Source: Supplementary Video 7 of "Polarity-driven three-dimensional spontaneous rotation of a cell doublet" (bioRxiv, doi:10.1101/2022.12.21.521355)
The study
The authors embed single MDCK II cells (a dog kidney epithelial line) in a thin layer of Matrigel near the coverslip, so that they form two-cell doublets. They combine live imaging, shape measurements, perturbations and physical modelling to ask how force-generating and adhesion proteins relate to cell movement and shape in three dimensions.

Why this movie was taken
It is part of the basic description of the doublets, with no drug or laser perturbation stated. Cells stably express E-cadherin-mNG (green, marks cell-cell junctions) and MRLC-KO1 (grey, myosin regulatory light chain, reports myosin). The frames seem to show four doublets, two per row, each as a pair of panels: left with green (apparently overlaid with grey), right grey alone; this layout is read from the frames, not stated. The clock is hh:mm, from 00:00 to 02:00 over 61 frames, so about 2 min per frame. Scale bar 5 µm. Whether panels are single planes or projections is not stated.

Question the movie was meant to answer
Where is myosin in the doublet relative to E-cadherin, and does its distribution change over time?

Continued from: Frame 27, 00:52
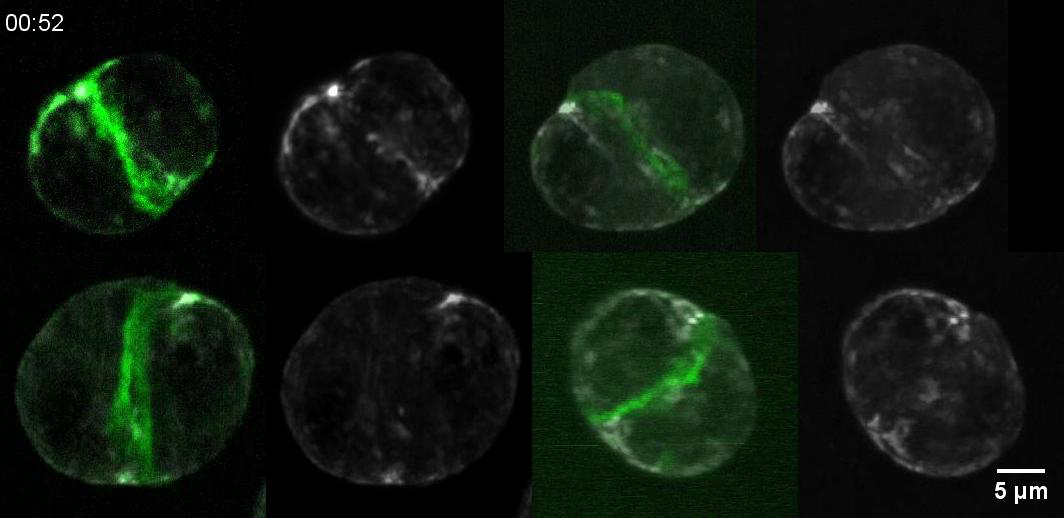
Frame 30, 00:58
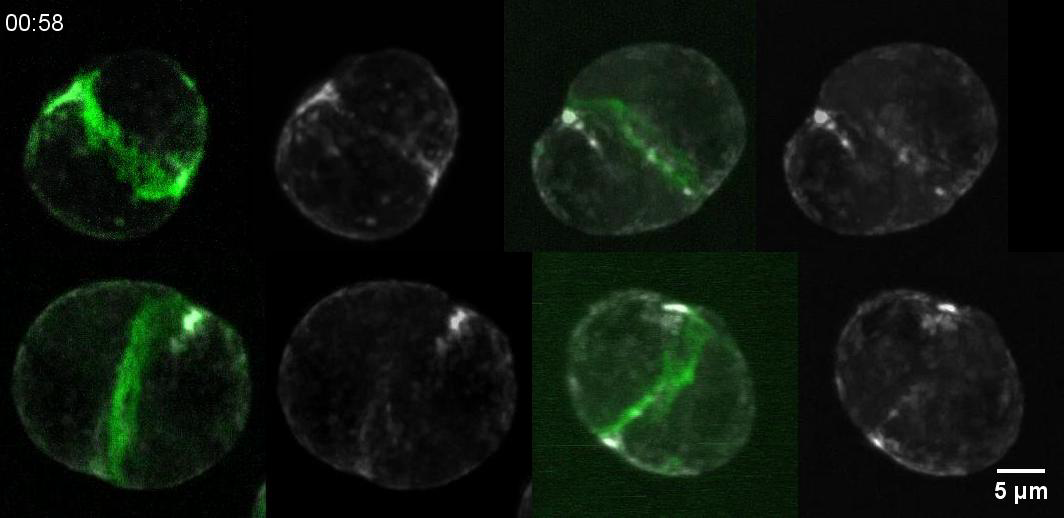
The pairs keep turning, and two contacts are now closing on the myosin ahead of them. In the lower-right doublet, the fan near the left contact end shrinks to a spot touching the E-cadherin, with a faint line running inward, while scattered opposite clusters fuse into a bright cortical bar. The contact turns about 10°, as expected if actomyosin compacts while drawing each edge toward it.

The lower-left contact turns by roughly 15°. Its leading focus buckles inward from the cortex and thickens beneath a small surface notch, consistent with local contraction; the opposite spot briefly brightens, then fades as the contact reaches it.

The upper-right contact turns several degrees, a little slower than before, although its notch focus stays strong and its filament becomes beaded. Myosin specks also appear along the contact, so position and brightness still do not set speed.

In the upper-left doublet, the focus spreads along the cortex and the contact turns about 10° more. Its lower half broadens into an E-cadherin patch as the brightened outer arm shrinks, favouring out-of-plane tilting over lasting cortical recruitment.

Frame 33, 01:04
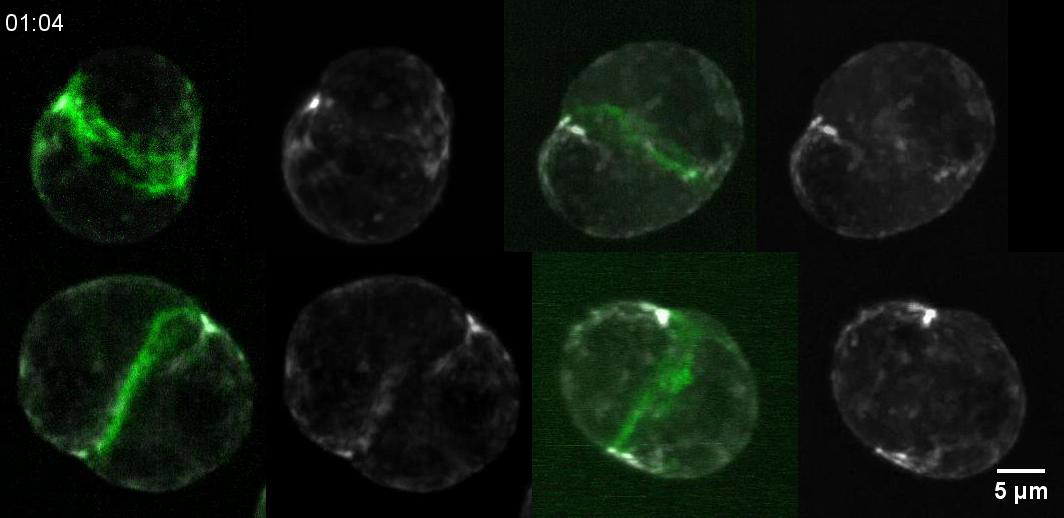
The contact edges are being drawn up to the myosin at the surface. In the lower-left doublet, the thick focus compacts into a spot at a sharpening notch. The contact turns by another 10° or more, and its upper end, which previously stopped short, arches over to meet that spot. A second E-cadherin strand appears beneath the arch, probably the rim of a curved or tilted contact. This fits pulling concentrated at the edge, which bends the contact while the pair turns.

In the lower-right doublet, the cortical bar condenses while myosin spreads along the surface ahead of both ends, and the contact steepens by roughly 10°. The upper-right contact turns several degrees; its notch focus loosens, a thin myosin line along the contact comes and goes, and specks gather beyond the opposite end.

In the upper-left doublet, one focus tightens at its notch while an opposite star forms with E-cadherin prongs, then disperses within minutes. The contact flattens by about 10°, continuing the turn it shares with the right-hand pairs, and its splitting into strands suggests that it is also tilting out of plane.

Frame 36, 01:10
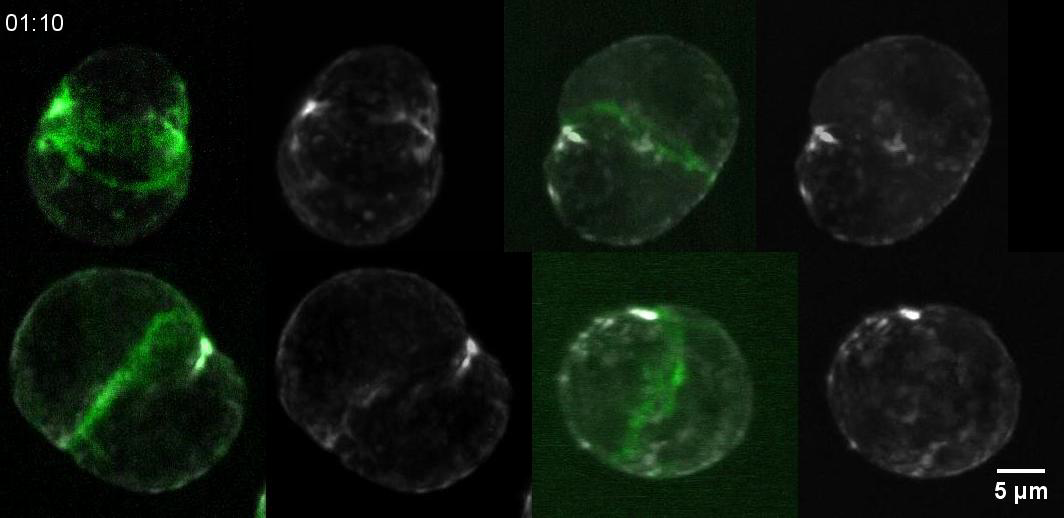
The cells keep contracting myosin at the contact edges, and the surface is now drawn in most strongly there. In the lower-left doublet, the focus extends an inward, beaded cable, shortens it, then becomes a thick wedge about 3 µm further along the cortex as its notch deepens. The contact turns by another 10° or more, with its arched E-cadherin end still trailing, consistent with contraction that both indents the surface and leads the turn.

The lower-right contact steepens by roughly 10° and becomes wavy as the outline rounds up. Its upper focus flattens into a cortical plaque ahead of the contact, while the opposite bar disperses, so balanced bright foci are again not needed.

In the upper-right doublet, the notch focus condenses and myosin briefly lines the contact before gathering into a mid-contact patch, while the contact turns by about 7°, much as before.

The upper-left E-cadherin opens into a broad ring, probably an increasingly face-on contact, as its long axis swings 15–20° to lie nearly level. A forked myosin cable forms at a new notch opposite the existing focus, restoring two-sided activity.

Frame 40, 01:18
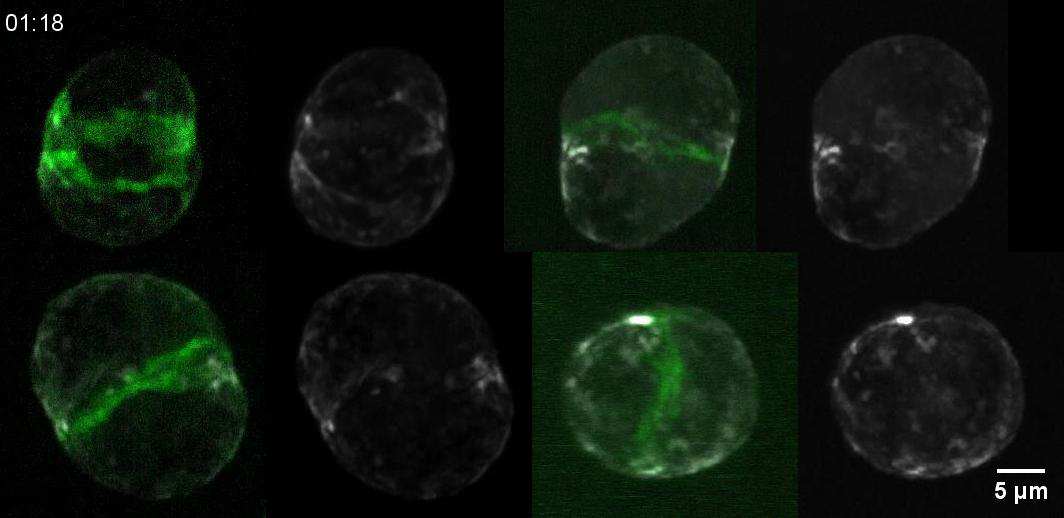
Notch foci are breaking up at the contact edges, probably releasing local tension, yet the doublets keep turning at their usual pace. In the lower-left one, the wedge first tightens into a spot with two prongs at the notch, then frays within about two minutes into fibres and scattered foci. The notch flattens and the contact turns by about 13° in eight minutes, its leading end closing on those remnants; myosin also gathers at the opposite end and as a fibrous line along part of the contact. Notch depth thus follows focus compaction, whereas rotation neither stops nor clearly speeds up when the focus disperses.

The upper-right focus likewise compacts, then splits into short parallel filaments as its notch opens. New cortical myosin lies ahead of the opposite end, and the contact turns by nearly 10° more. In the lower-right doublet, the plaque condenses while cortical specks persist ahead of the other end, and the contact smooths and steepens by over 10°.

The upper-left E-cadherin clears into a ring with a dim centre, strengthening the face-on reading, while its axis turns 10–15° further; a thin myosin line follows its lower rim, so contractile myosin probably borders the contact.

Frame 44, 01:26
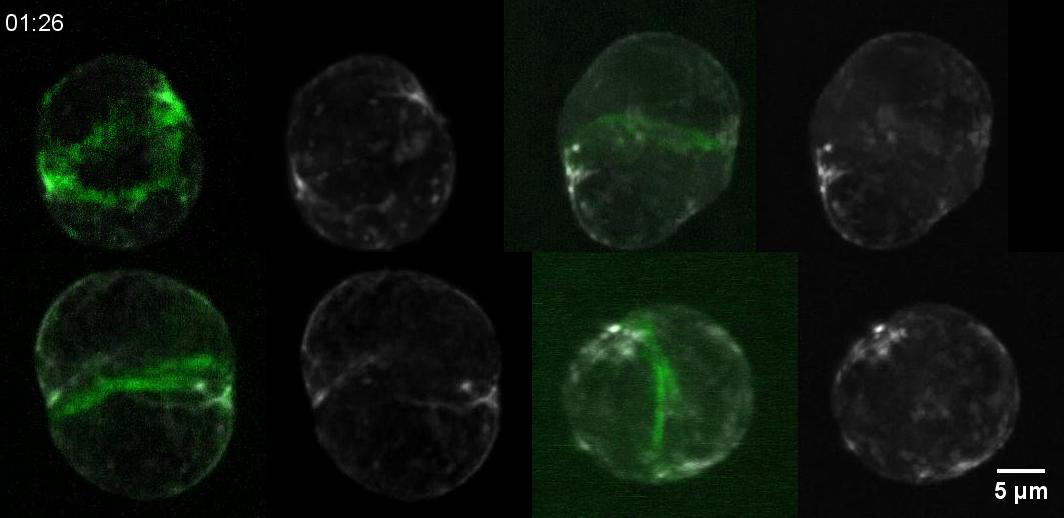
Both ends of the contact are contracting again, and the lower-left doublet shows this opposed arrangement most clearly. Its scattered right-hand myosin condenses into a tight star, then becomes a Y-shaped focus with a long cable reaching into the lower cell, while a weaker filament runs from the opposite end into the upper cell. The contact turns by nearly 20° toward these foci, as expected if each cell pulls one edge.

In the lower-right doublet, the upper plaque stays intense for about two minutes, then breaks into a spray of foci as the contact end closes on it. Myosin persists ahead of the other end, and the contact turns roughly 15° and straightens. The upper-right focus briefly extends an inward bar, compacts, then splays beside the notch as the contact turns roughly 10°.

The upper-left E-cadherin ring persists, but its upper rim becomes oblique as the ring's long axis swings about 30°. A myosin line there gathers into a star at the notch, alongside concentrating E-cadherin, consistent with contraction around the contact's border.

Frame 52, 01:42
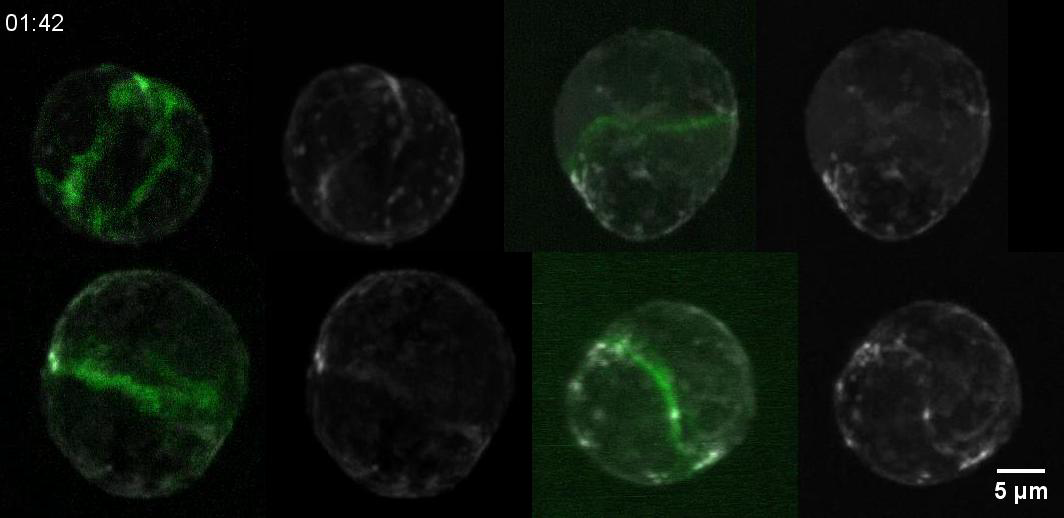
The cells keep turning as contractile activity shifts between opposite contact edges. In the lower-left doublet, the right-hand Y-focus weakens, brightens again beside a small notch around 01:36, then disperses into faint fibres. The left one draws an inward filament along the contact, loses it, then compacts into a cortical spot about 4 µm further along the surface. The contact swings roughly 25° and stays close behind it, so rotation survives a change in which end has more visible myosin.

In the lower-right doublet, the contact turns nearly 25° and curves between myosin ahead of both ends. A small myosin spot coincides with bright E-cadherin mid-contact at the end, showing that myosin can locally meet the adhesion.

The upper-right focus condenses, then breaks into cortical specks within about four minutes. Its notch opens and the contact end hooks toward them, again suggesting release of local tension.

The upper-left E-cadherin ring turns about 20° further and opens into two oblique strands, consistent with the contact tilting away from face-on. Its star fades, then a myosin cable follows one strand from the displaced notch, probably re-tensing the contact rim.

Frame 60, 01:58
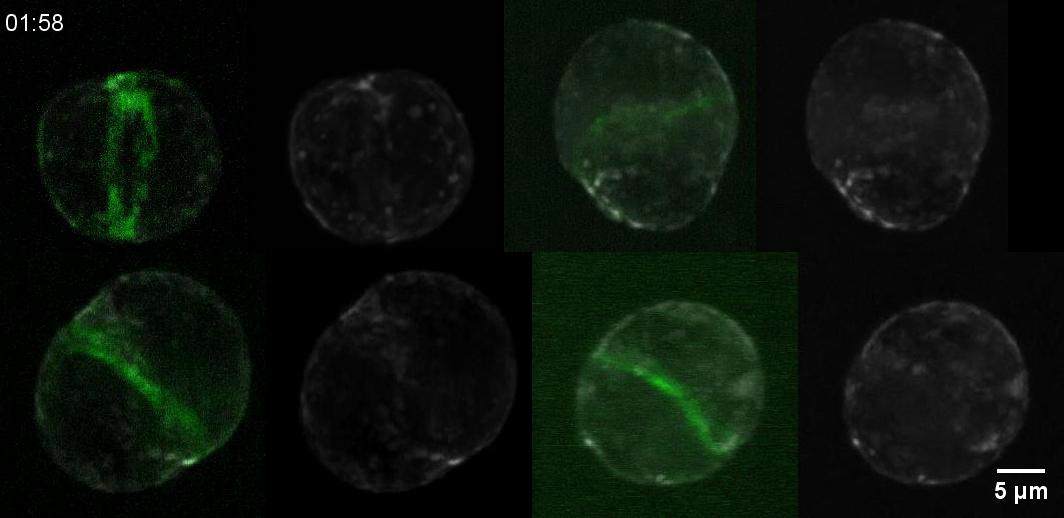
The doublets keep turning while their strongest myosin clusters disassemble, so no single bright focus is needed at every moment. In the lower-right pair, left-hand foci compact into an intense bar by 01:48, then largely disperse by 01:56, while myosin at the other end becomes diffuse. The contact still turns about 20°. Its mid-contact myosin spot is gone within two minutes, so that meeting with E-cadherin was fleeting.

In the lower-left doublet, the left focus dims at once and fades over several minutes as a faint myosin line appears along the contact. Myosin then gathers at a notch by the opposite end and fans out beneath a flattened surface ahead of the first, as the contact turns nearly 30°.

The upper-right foci condense, then fan out; the lower cell develops shoulders, consistent with cortical contraction, as its contact loses its hook and dims. E-cadherin has been dimming steadily in this and the left-hand doublets, so bleaching is likelier than lost adhesion.

The upper-left myosin cable dissolves. Its E-cadherin strands become patchy, then close into a narrow upright loop after about 30° of further turning, probably because the contact is also tilting edge-on.

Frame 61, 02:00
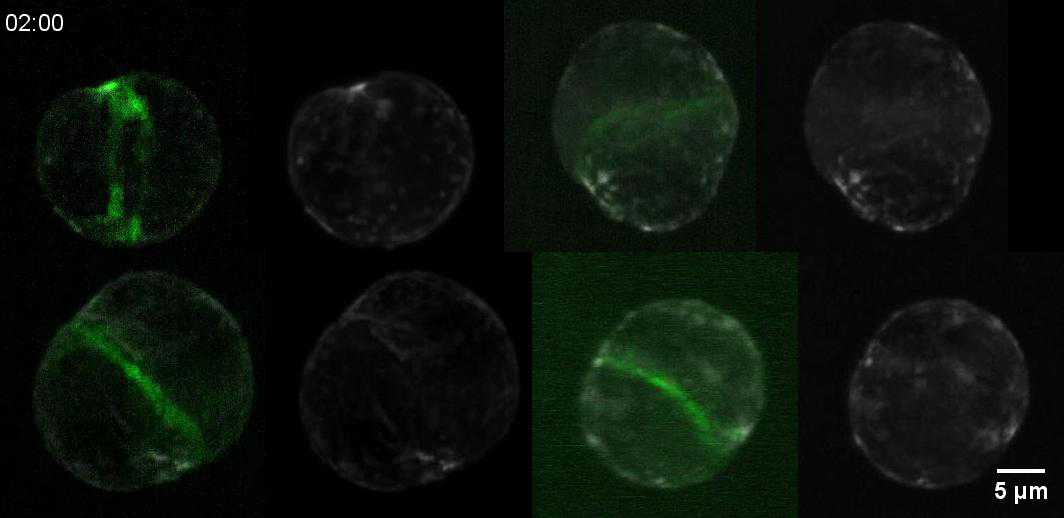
The cells are still remodelling myosin at the contact edges as the movie ends, with little turning in this last two-minute step. In the upper-left doublet, diffuse myosin condenses at the upper notch together with a bright E-cadherin spot, consistent with contraction at the contact's rim; the E-cadherin loop stays upright. The lower-left doublet does the reverse: its compact focus splays into several specks, while fine filaments extend inward near the other contact end. In the lower-right doublet, myosin regathers near both ends and the right-hand E-cadherin end kinks toward it, probably a local pull. The upper-right contact regains its hook toward the persistent myosin cluster, so its loss was transient or a focal effect.

Across two hours, E-cadherin persists at the contact, though its signal dims, probably by bleaching, while myosin favours the contact's edges, usually just ahead of each end in the direction of turning, and clusters rebuild within minutes. Placement therefore outlasts individual clusters. This fits opposed cortical pulling as the source of rotation, but the correlation cannot prove it.

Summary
Each doublet is two MDCK cells held together by a persistent E-cadherin contact, while myosin II tenses the cortex and contracts where the contact meets the surface. From 00:00 myosin sat mainly in patches near contact ends, and three contacts were clearly turning in the first four minutes. Over two hours the lower-left contact turned roughly 265°, the lower-right about 210°, the upper-right about 175° and the upper-left about 240°, or 1.5–2.2° per minute. The upper-left started slowly and also tilted out of plane, as its E-cadherin opened into a ring (01:10–01:26) and then narrowed. Myosin clusters condensed, extended inward filaments, frayed and rebuilt within minutes, usually just ahead of both contact ends (00:28, 00:40, 01:26). Contacts bent toward these foci and surface notches deepened beside them (01:04–01:10), consistent with local contraction. Turning continued after bright foci dispersed (00:46, 01:18). The simplest reading is opposed cortical pulling, one cell at each edge, probably resisted by Matrigel grip. This movie shows no force or perturbation; companion movies of the study report that blebbistatin stops rotation and that ablating myosin clusters arrests it.

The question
The movie answers this clearly for the in-plane pattern and partly for three dimensions. E-cadherin spans the contact, and where tilt shows its face it looks brighter at the rim than in the middle (upper-left 01:18). Myosin is low along most of the contact and enriched in cortical foci at its edges. In all four doublets the brightest edge myosin usually sat ahead of the nearby E-cadherin end in the direction of turning, by a median of about 3–17°, so at the two ends it lay in opposite directions. The ends were often unequal, commonly by 1.5–2 times in brightness. The distribution does change: foci form, split, move and vanish within minutes, and the stronger end can switch (01:42). What persists is the edge preference, which travels with the turning contact. Exceptions are transient lines or patches on the contact (upper-left 00:16, upper-right 01:10). At 02:00 foci stand out less from the rest of the cell than in mid-movie; overall dimming, probably bleaching, adds to this but does not explain it all. Tilt and unknown projection limit the upper-left doublet, and causation is untested here.

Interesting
1. Doublets turn in opposite directions: lower-left clockwise as viewed, the other three counterclockwise. This suggests direction is set within each pair rather than by fixed cell handedness. The opposite turning is clear; the inference is weak with so few pairs. Scoring many doublets in a known viewing orientation would test it.

2. Notch depth and focus brightness do not set turning speed. The lower-left notch deepened as its focus compacted, then flattened as the focus frayed, while the contact kept turning at roughly 2° per minute (01:10–01:18). Across each doublet, how strongly foci stood out hardly correlated with speed. Perhaps tight foci mainly indent the edge, while total or out-of-plane cortical myosin sets the drive. I am fairly sure speed does not follow visible foci, but not of the mechanism. Measuring whole-surface myosin, notch and rotation together in 3D would test it.

3. The lower-left leading focus moved about 3 µm along the cortex by 00:52, about as far as the turning contact edge, and kept a lead of roughly 20–35° over the contact's axis for most of the movie. A focus that disperses can reappear at that same lead (00:52), so the site seems remembered even when the cluster is not. Myosin could be rebuilt there, perhaps by local Rho activation, or slide with the cortex. I am fairly sure of the steady lead only. Faster volumetric imaging with photoconvertible myosin and a Rho sensor would distinguish these.

